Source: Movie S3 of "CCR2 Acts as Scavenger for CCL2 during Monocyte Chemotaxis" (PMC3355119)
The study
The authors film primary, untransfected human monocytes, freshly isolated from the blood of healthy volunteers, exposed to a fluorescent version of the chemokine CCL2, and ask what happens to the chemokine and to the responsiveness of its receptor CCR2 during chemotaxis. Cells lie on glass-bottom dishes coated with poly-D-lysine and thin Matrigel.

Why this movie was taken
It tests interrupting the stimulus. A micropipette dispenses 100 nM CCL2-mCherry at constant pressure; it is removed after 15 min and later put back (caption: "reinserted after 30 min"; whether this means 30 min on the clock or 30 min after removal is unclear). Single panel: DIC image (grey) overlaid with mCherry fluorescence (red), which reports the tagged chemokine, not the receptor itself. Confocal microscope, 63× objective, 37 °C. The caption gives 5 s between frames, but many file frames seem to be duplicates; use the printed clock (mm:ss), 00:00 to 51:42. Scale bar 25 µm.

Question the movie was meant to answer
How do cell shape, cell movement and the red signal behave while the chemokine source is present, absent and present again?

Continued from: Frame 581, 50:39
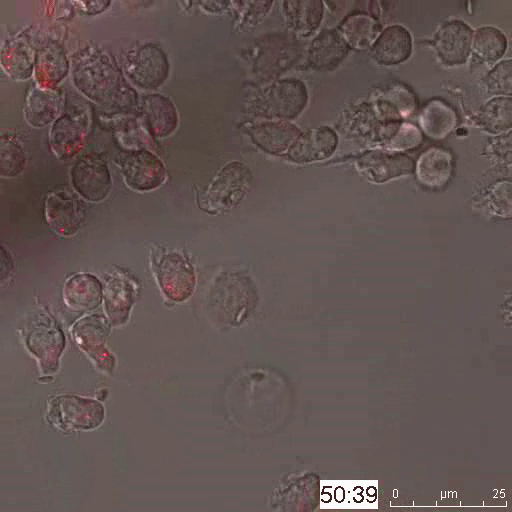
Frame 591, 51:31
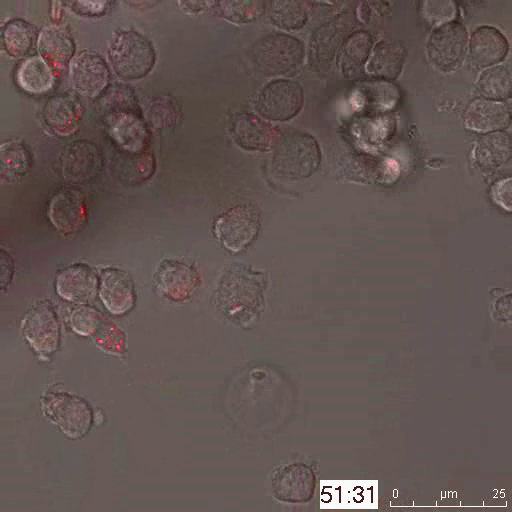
Many monocytes lose their polarity again within the minute, as they did at the earlier losses of stimulus. Fronts and spikes persist to about 51:05; by 51:21-51:31 many lower cells, and one far-side cell, are smoother and rounder. The tip remains at the edge of the field, but the haze beside it begins to fall by about 51:00 and has dropped by roughly half by 51:31, so falling Gi-Rac input is probably letting cortical tension even out. Focus changes or a brief pause after the tip moved cannot be excluded.

CCL2-mCherry follows shape only partly. In the lower trio, the tightly narrowed rear broadens and its puncta spread, but a lower-column cell that becomes smoother keeps its puncta in one cluster, which moves from rear to flank. Two cells nearer the tip still gain about 4-7 µm toward it, one rising out of focus, so the response is not lost everywhere.

The raised cluster withdraws its ruffles and long process and restacks as its rear cells lift out of focus, suggesting weak attachment. The barely labelled cell drifts or crawls another 9 µm down the field despite losing its curled front by 51:05, so some of its motion may be passive.

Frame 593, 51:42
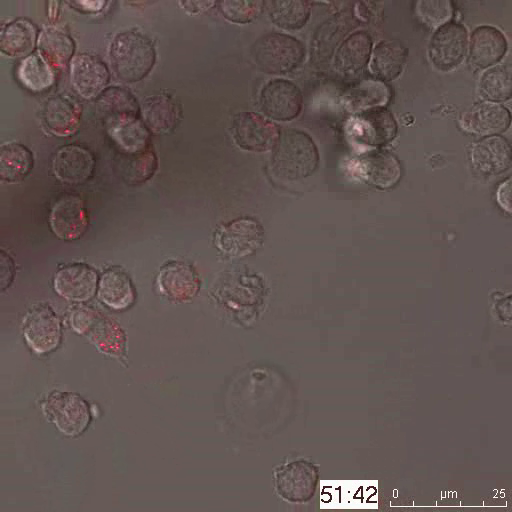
The monocytes end the movie in this less polarised state rather than recovering. Most lower cells remain round, with little net movement in 11 s, while the tip stays at the edge of the field and its plume is still weak. A falling stimulus is therefore the likeliest cause of the lapse, though not proven. CCL2-mCherry placement shifts only gradually: one lower-column cell's single flank patch becomes several puncta along its flank and base, and the trio cell's puncta spread through a broad body trailing a thin strand, probably a retraction fibre. Two cells in the open ground still carry folded ruffles, so actin remains active without a clear sourceward front.

In the raised cluster, the lowest mCherry-bearing mass swings about 7 µm to the source side, roughly 0.7 µm/s. This is too fast for crawling and suggests a weakly held cell pivoting in flow, though focus and overlap make its identity uncertain.

Overall, polarity required continuing CCL2, internalised ligand outlasted it, and usable CCR2 still supported chemotaxis after the long interruption.

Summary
Human monocytes read external CCL2 through CCR2, whose Gi signalling probably biases actin assembly toward the source, while bound chemokine is taken in. At 00:00 the cells are round and unlabelled. With the pipette in the field from 00:15, cells about 65 µm away raise short spikes by 00:31-00:36, CCL2-mCherry appears at their rims by about 00:47 and in puncta by about 02:21. The cells then ruffle and crawl toward the source at about 5 µm/min. In a first, unannounced interruption the tip is gone by 05:03 and the plume by 05:14; most cells lose their fronts by 05:51 and stay round. The source returns at 08:49, spikes reappear within about 15 s and crawling resumes, with puncta mostly away from the source (11:42), and cells re-aim as it moves (13:06).

After the tip leaves by 13:58, most cells are round by 15:11. They stay nearly stationary through 45:40, with only undirected ruffles, while the area of bright puncta halves by 15:17 and is near a tenth by 20:36. The tip is back at 45:45; even distant lower cells raise spikes by 45:56-46:01 and directed crawling resumes (47:51), followed by re-aiming (49:36-50:39). Many cells round up again by 51:31 as the plume weakens, with the tip still present.

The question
With the source present, cells polarise, crawl toward it and collect CCL2-mCherry mostly rearward (11:42, 13:06). With it absent, they round up within about a minute and lose directed movement although internal signal persists, fading over minutes (15:11, 20:36, 39:59). When it returns, most protrude within 10-20 s, crawl at about 5-9 µm/min and show fresh outlines, then rearward puncta about two minutes after the return (46:27, 47:51), much as at first exposure.

The movie answers clearly for shape and movement, but partly for the signal, since bleaching and focus could cause dimming. Reinsertion about 32 min after removal fits 30 min after withdrawal. CCR2 is unlabelled, so recycling, synthesis or a spare surface pool cannot be separated. Other movies of the study help with mechanism: cells given a CCR2 antagonist stay unlabelled, and pertussis-toxin-treated cells take up ligand but hardly move, which supports CCR2 for uptake and Gi for movement. New arrivals and late rounding complicate the recovery.

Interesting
1. Internal CCL2 follows polarity only loosely. Crawling cells carry puncta rearward, but in the first gap (05:40-08:44) rounded cells keep them about 2 µm off centre, while the leader's cluster spreads within a few minutes of the second withdrawal. Some cells may thus retain a hidden rear, perhaps at the centrosome, after the front is lost. Moderate confidence in the pattern, low in the mechanism. Test: 3D imaging with endosome and centrosome markers, returning the source from the opposite side.

2. The leading cell forms large compartments partly edged by mCherry (11:42), yet later crawls at over 12 µm/min; they are no longer obvious by 15:11. They may be macropinosomes, but because antagonist-treated cells in another movie stay unlabelled, their ligand probably entered bound to CCR2 rather than in bulk fluid. Low confidence, from one cell; blocked cells may also ruffle too little to drink. Test: co-uptake of fluorescent dextran, adding a CCR2 antagonist or macropinocytosis inhibitor after polarisation.

3. A barely labelled cell crawls about as fast as heavily labelled ones (about 7 µm/min by 11:42), so accumulated ligand may not set speed. Moderate confidence; its internal signal could be out of focus. Test: correlate whole-cell mCherry and surface CCR2 with speed across many cells, and block endocytosis.

